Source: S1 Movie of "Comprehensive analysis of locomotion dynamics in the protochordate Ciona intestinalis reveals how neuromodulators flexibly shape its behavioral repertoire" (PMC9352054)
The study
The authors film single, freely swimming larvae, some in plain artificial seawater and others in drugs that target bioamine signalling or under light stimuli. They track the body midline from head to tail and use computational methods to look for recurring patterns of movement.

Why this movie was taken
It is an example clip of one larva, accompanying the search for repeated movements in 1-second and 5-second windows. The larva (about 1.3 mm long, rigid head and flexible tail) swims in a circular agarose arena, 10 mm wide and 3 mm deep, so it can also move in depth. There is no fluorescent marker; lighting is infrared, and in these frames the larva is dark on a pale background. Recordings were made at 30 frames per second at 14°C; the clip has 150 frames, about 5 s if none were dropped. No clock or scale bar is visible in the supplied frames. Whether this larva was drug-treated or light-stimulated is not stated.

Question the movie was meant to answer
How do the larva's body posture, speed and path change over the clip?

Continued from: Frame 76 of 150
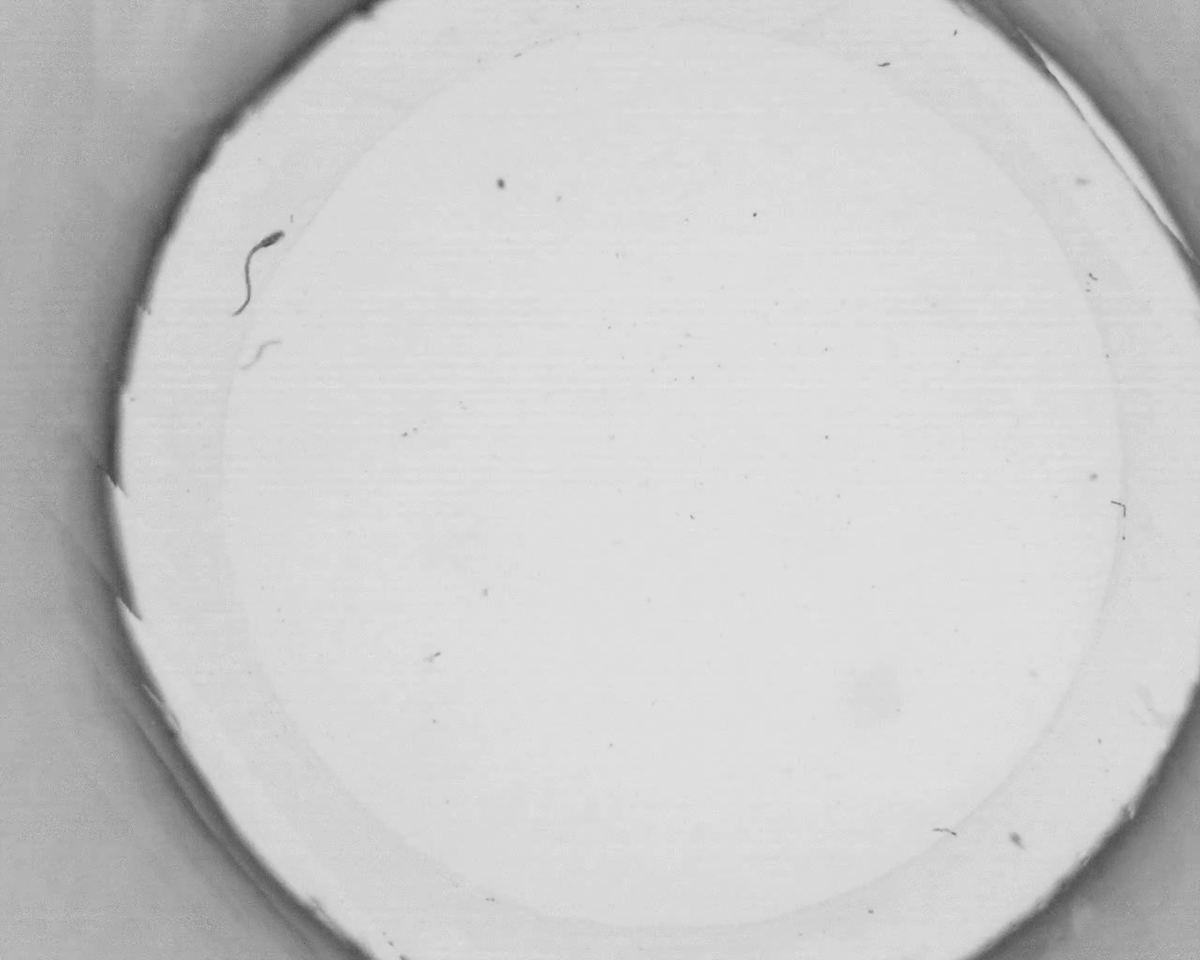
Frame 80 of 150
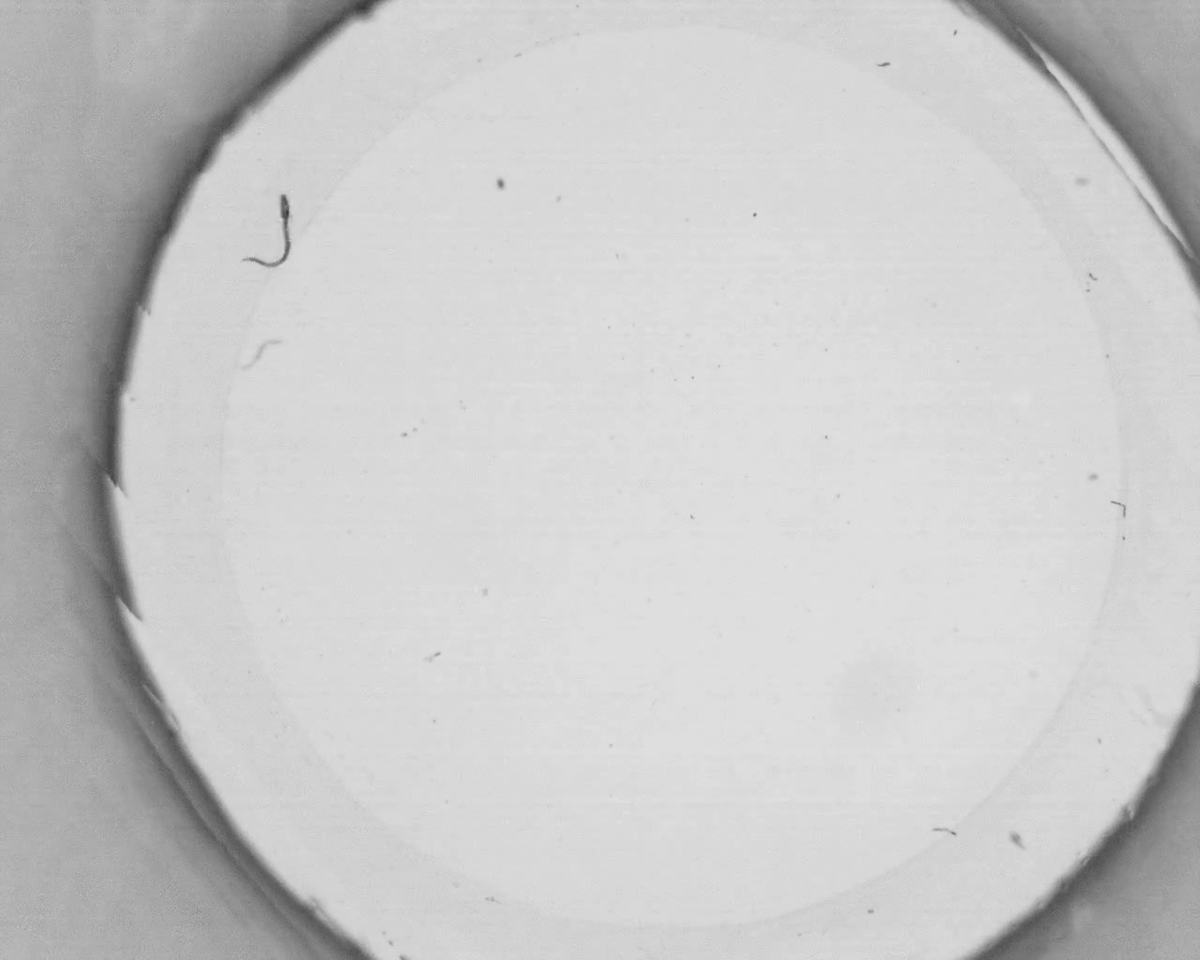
The larva is now swimming, with left and right tail muscles driven in alternation. Across consecutive frames about 33 ms apart, a strong bend concave to its right in the rear tail gives way to a weak S, and later to a deep mid-tail bend concave to its left. In several frame pairs, a bend near the head or front tail is matched one frame later by one farther back, which supports a head-to-tail wave. Beats this fast could still be undersampled, so the rate is uncertain.

The rigid head swings back as the tail pushes sideways on the water. It ends pointing about 60° to the left of where it began, while the line from tail tip to head barely turns, so much of this may be recoil or the start of another turn. The body advances about 0.4 mm in 0.13 s, roughly 3 mm/s. The strong left bend ends with the head aimed toward the arena edge again, though not touching it.

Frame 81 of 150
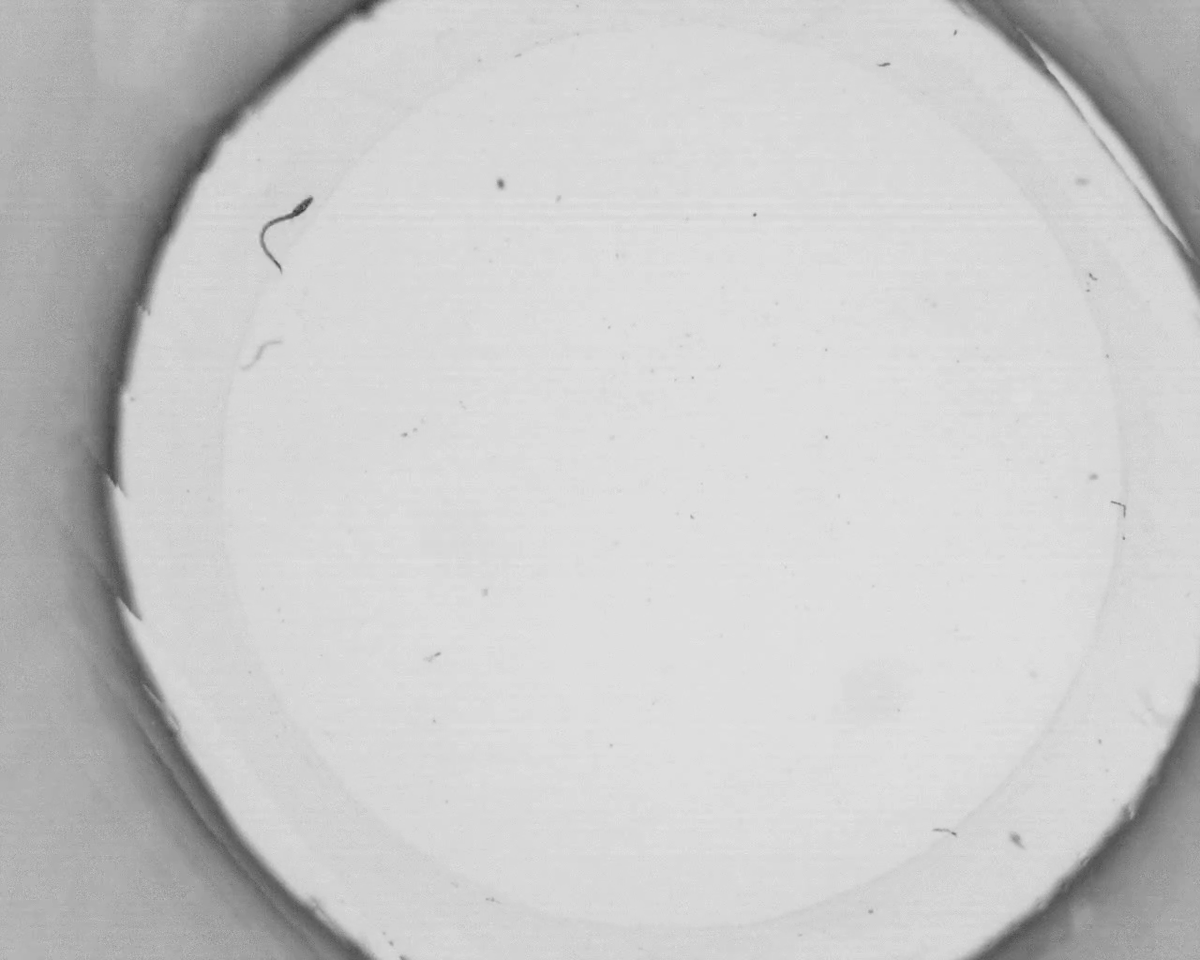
The larva's tail has swung from a left-sided bend to a right-sided one within about 33 ms, as expected when drive alternates between the two muscle bands. The bend concave to its left has been replaced by a deep one concave to its right, centred slightly farther forward. A weak leftward curve where head meets tail may be the next left bend starting at the front. If this is about one half-cycle, the tail is beating at roughly 13–15 per second, but extra beats could be hidden.

The head swings about 50° back to the right, while the line from tail tip to head turns only about 10°. The leftward swing in the last note was therefore mostly recoil, not the start of a turn. The tail tip moves about 0.5 mm to the right and the middle of the tail about 0.35 mm to the left, but the body's mean position advances only about 0.1 mm, so much of this motion goes into side-to-side swinging. The head now points away from the nearest wall.

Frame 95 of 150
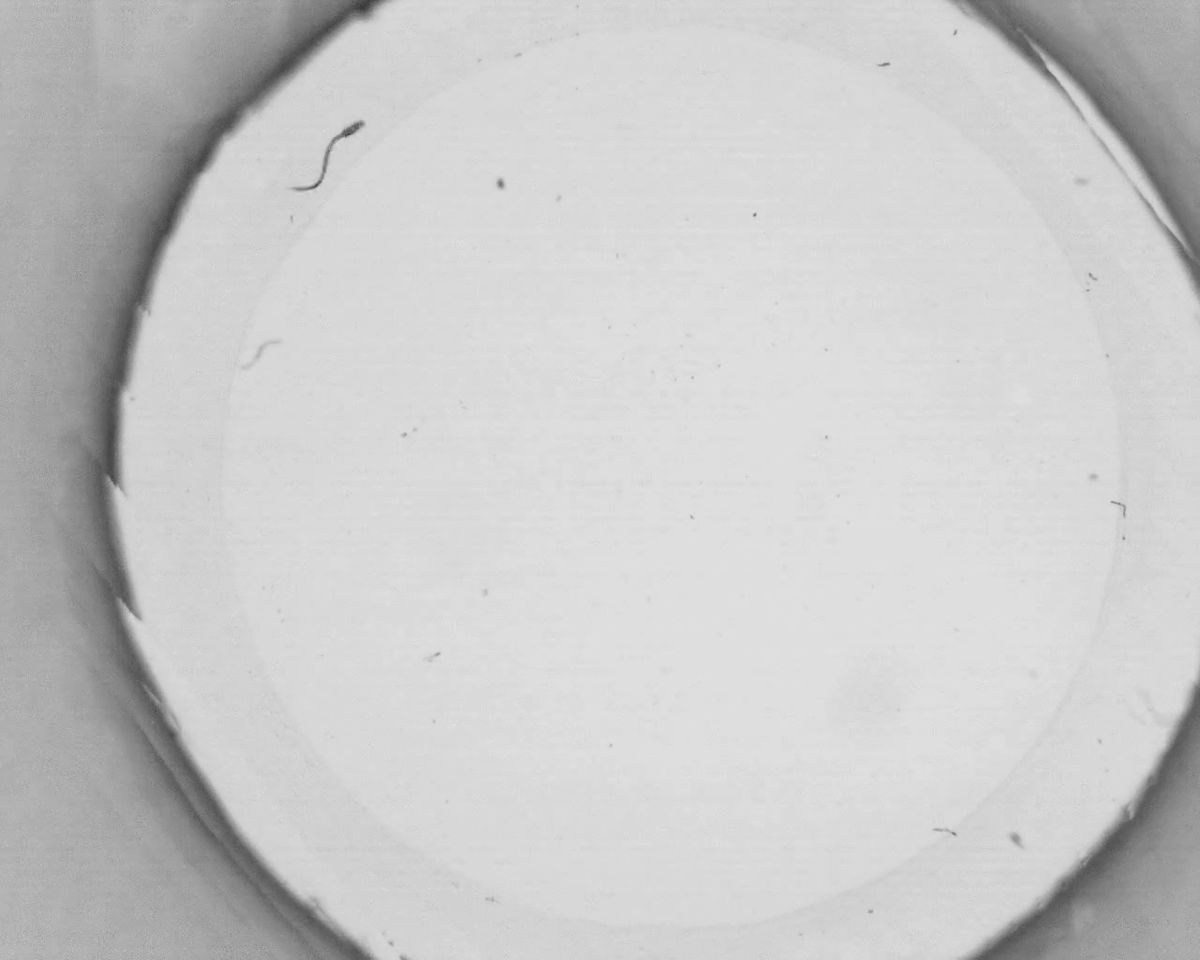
The larva's swimming circuit settles into a steady rhythm that now yields sustained forward travel. The body covers roughly 1 mm in 0.47 s, a little over 2 mm/s, with no visible pause. The tail reverses its bend in nearly every 33 ms frame, and the head swings by roughly 50–90° with it. Postures two frames apart look broadly alike, but their bends drift slowly forward. If the wave runs head to tail, each beat therefore lasts slightly longer than 67 ms, or just over 14 beats per second; a rate near 44 would look the same, and dropped frames would change both.

Both mirror-image S-shapes appear, so each region bends to both sides in turn. In earlier work on Ciona, blocking glycine receptors broke this left-right alternation without stopping the rhythm on each side (PMC2822779), so such inhibition probably keeps opposing strokes in sequence.

The larva swims beside the wall without touching it. Averaged over whole beats, its tail-to-head axis turns roughly 10–15° right, a gentle turn; the larger change between the first and last frames is partly stroke phase.

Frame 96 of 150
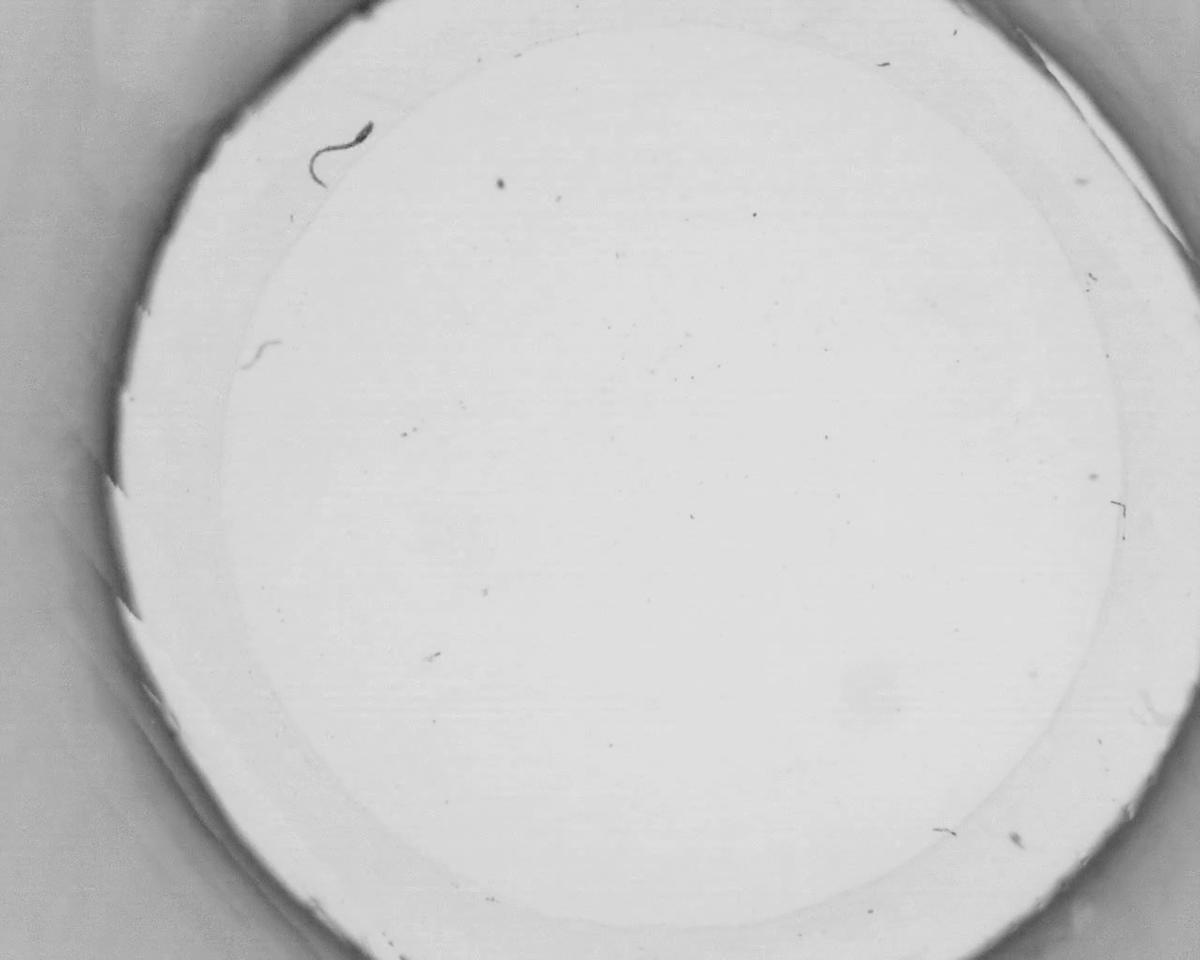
The larva has advanced by about half a tail beat, the next stroke of the same left-right rhythm. At frame 95 the front of the tail was concave to its right and the rear concave to its left. One frame (33 ms) later, the front curves weakly left and the rear forms a deep hook concave to its right. The simplest reading is that the right-sided bend has travelled backward while a new left bend begins behind the head. That again supports a head-to-tail wave at about 14 beats per second, with faster beats still possible. Whether muscle activity itself travels tailward, or the bend is shaped by tail stiffness and drag, cannot be seen.

The rigid head swings 20–25° left as the tail tip sweeps about 0.3 mm to the right. This is probably mostly recoil. The tail-tip-to-head line also turns about 15° left, a reversal that shows how strongly stroke phase affects this line between single frames. The body's centre advances about 0.1 mm, and the larva stays clear of the wall.

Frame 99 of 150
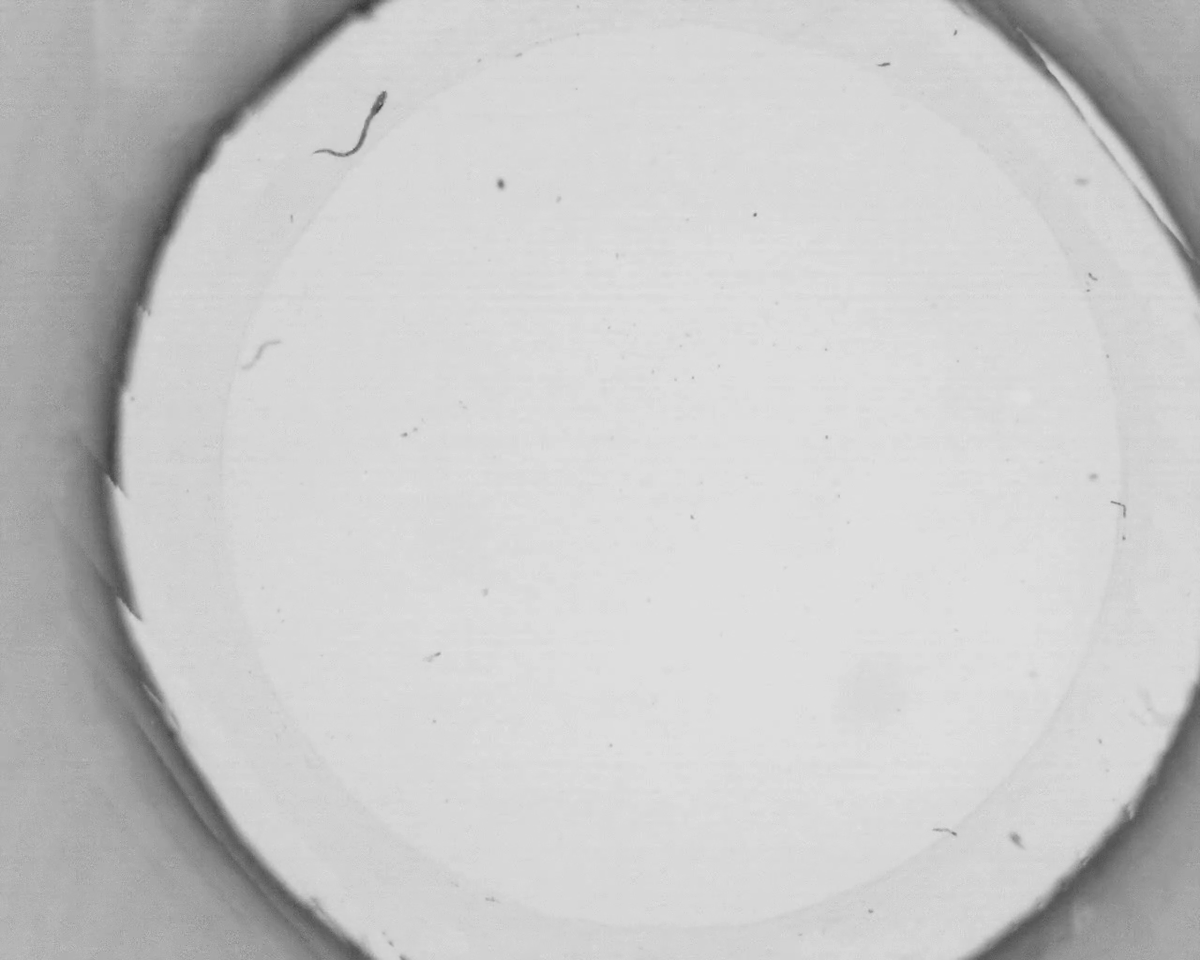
The larva's swimming circuit repeats its rhythm for almost another beat and a half, carrying the body along the wall on a nearly straight course. The tail alternates between a rear hook concave to its right and a bend concave to its left, and each shape nearly returns about 67 ms later. This again fits about 14 beats per second, though faster beats could still hide between frames.

In the latest stroke, the weak left bend behind the head gives way to a deeper one in the middle and rear of the tail, while a faint right curve remains at the tip. That is what a bending wave passing off the tail should look like.

Comparing matching postures removes most of the recoil: the larva gains about 0.24 mm per beat, roughly 3.5 mm/s, faster than the earlier average of a little over 2 mm/s. Its tail-to-head axis changes by only a few degrees between them, so left and right strokes largely balance and give thrust without a clear turn.

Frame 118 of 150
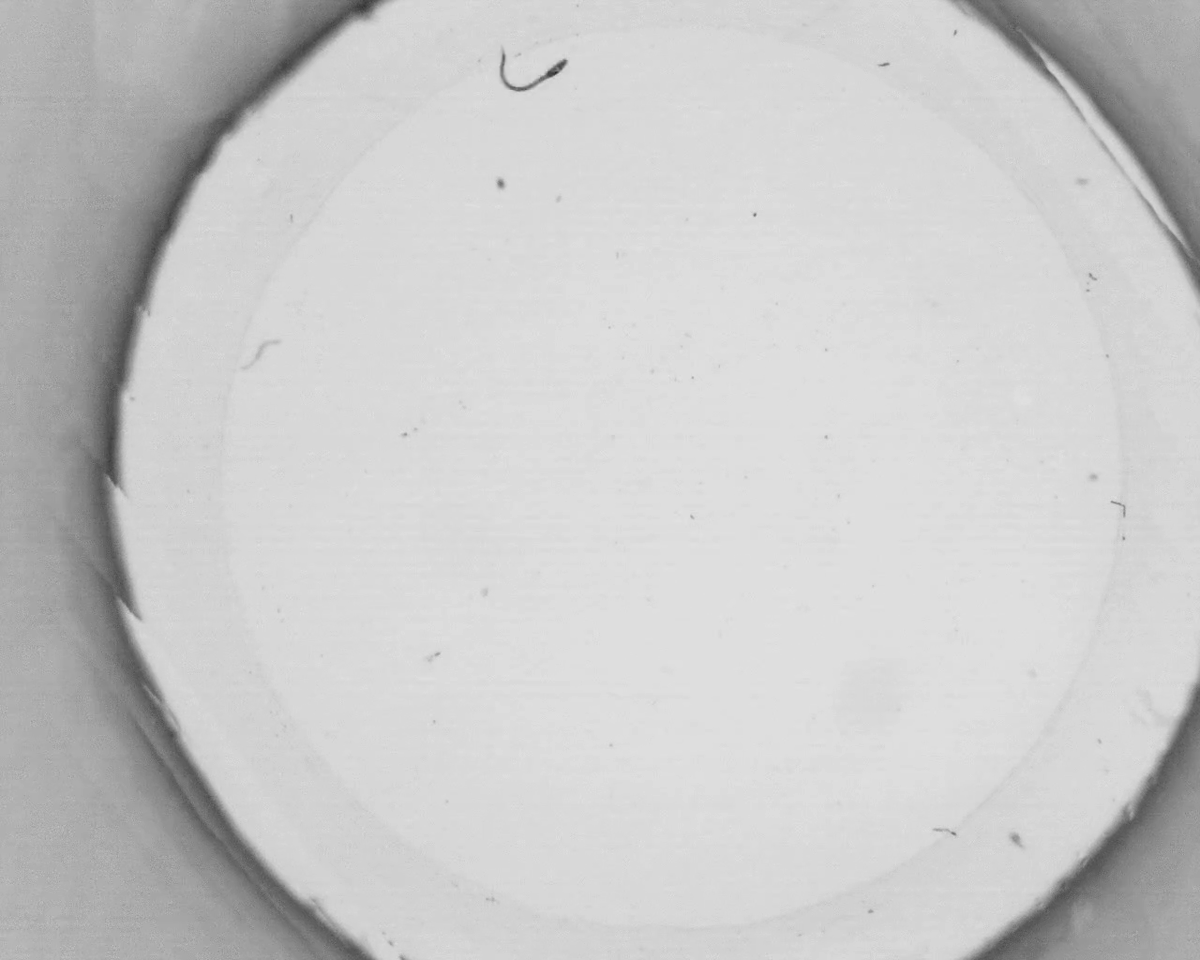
The swimming circuit keeps its left-right rhythm for another 0.63 s, but the larva's course now curves to the right. Its tail-to-head axis turns about 50°, fastest in the first 0.25 s, then pausing before it resumes. The path bends the same way, so this is a real turn, unlike the nearly straight course just before.

Front-left, rear-right bends recur at frames 105 and 109, while samples 100 ms apart are mostly near mirror images. Both fit about 14 beats per second, though faster beats remain possible. The body travels about 1.6 body lengths, roughly 3.3 mm/s, with no visible pause.

The larva turns more than the wall curves and ends roughly 0.4 mm farther from it, with no visible contact. Averaged over whole beats, the tail is curved to the right by roughly 15–20°, and most strongly during the fastest part of the turn. Stronger or longer right-sided contractions could give this bias and steer the larva, as could an uneven tail, water forces near the wall or body tilt. The current deep left bend is probably one stroke of the cycle, and does not signal a left turn.

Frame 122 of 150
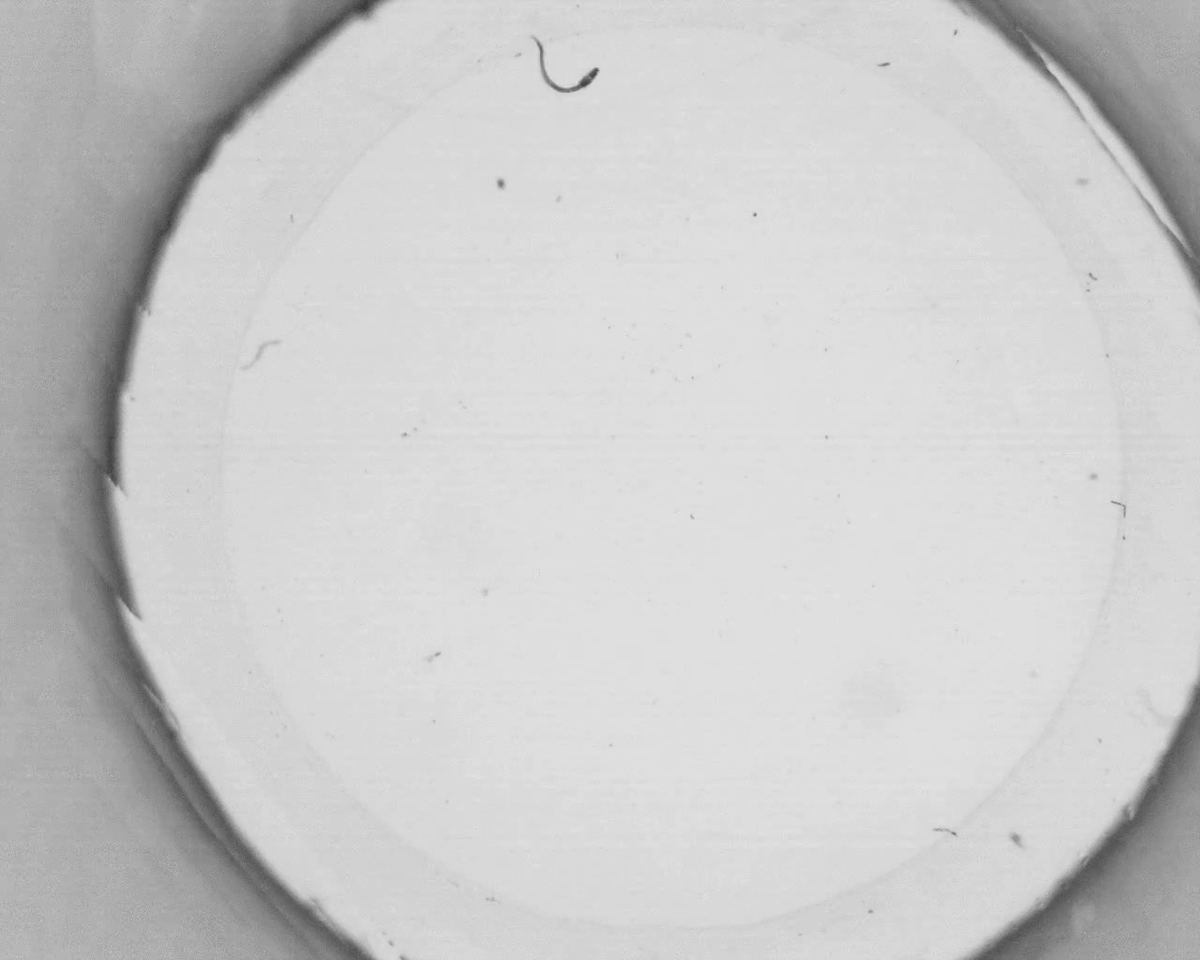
The larva's swimming circuit completes about two more beats and carries the rightward turn further. The tail bends concave to its left, then right, and each shape nearly returns about 67 ms later, which again fits about 14 beats per second, with faster beats still possible. Matching postures remove most of the recoil: in both stroke phases the tail-to-head axis turns roughly 10–15° right, while the larva travels about 0.4 mm, near 3 mm/s.

The side-to-side head swings widen from roughly 80° to 110°. Stronger contraction of both muscle bands could do this, but the bends also lie farther forward, so two samples per beat may simply be catching a different part of each stroke. In the middle of the tail, right bends reach about 120° while left ones range from about 75° to 120°. That weakly favours a right-sided bias, through contraction strength or tail shape, although stroke phase, body tilt or water forces near the wall could contribute. No wall contact is visible.

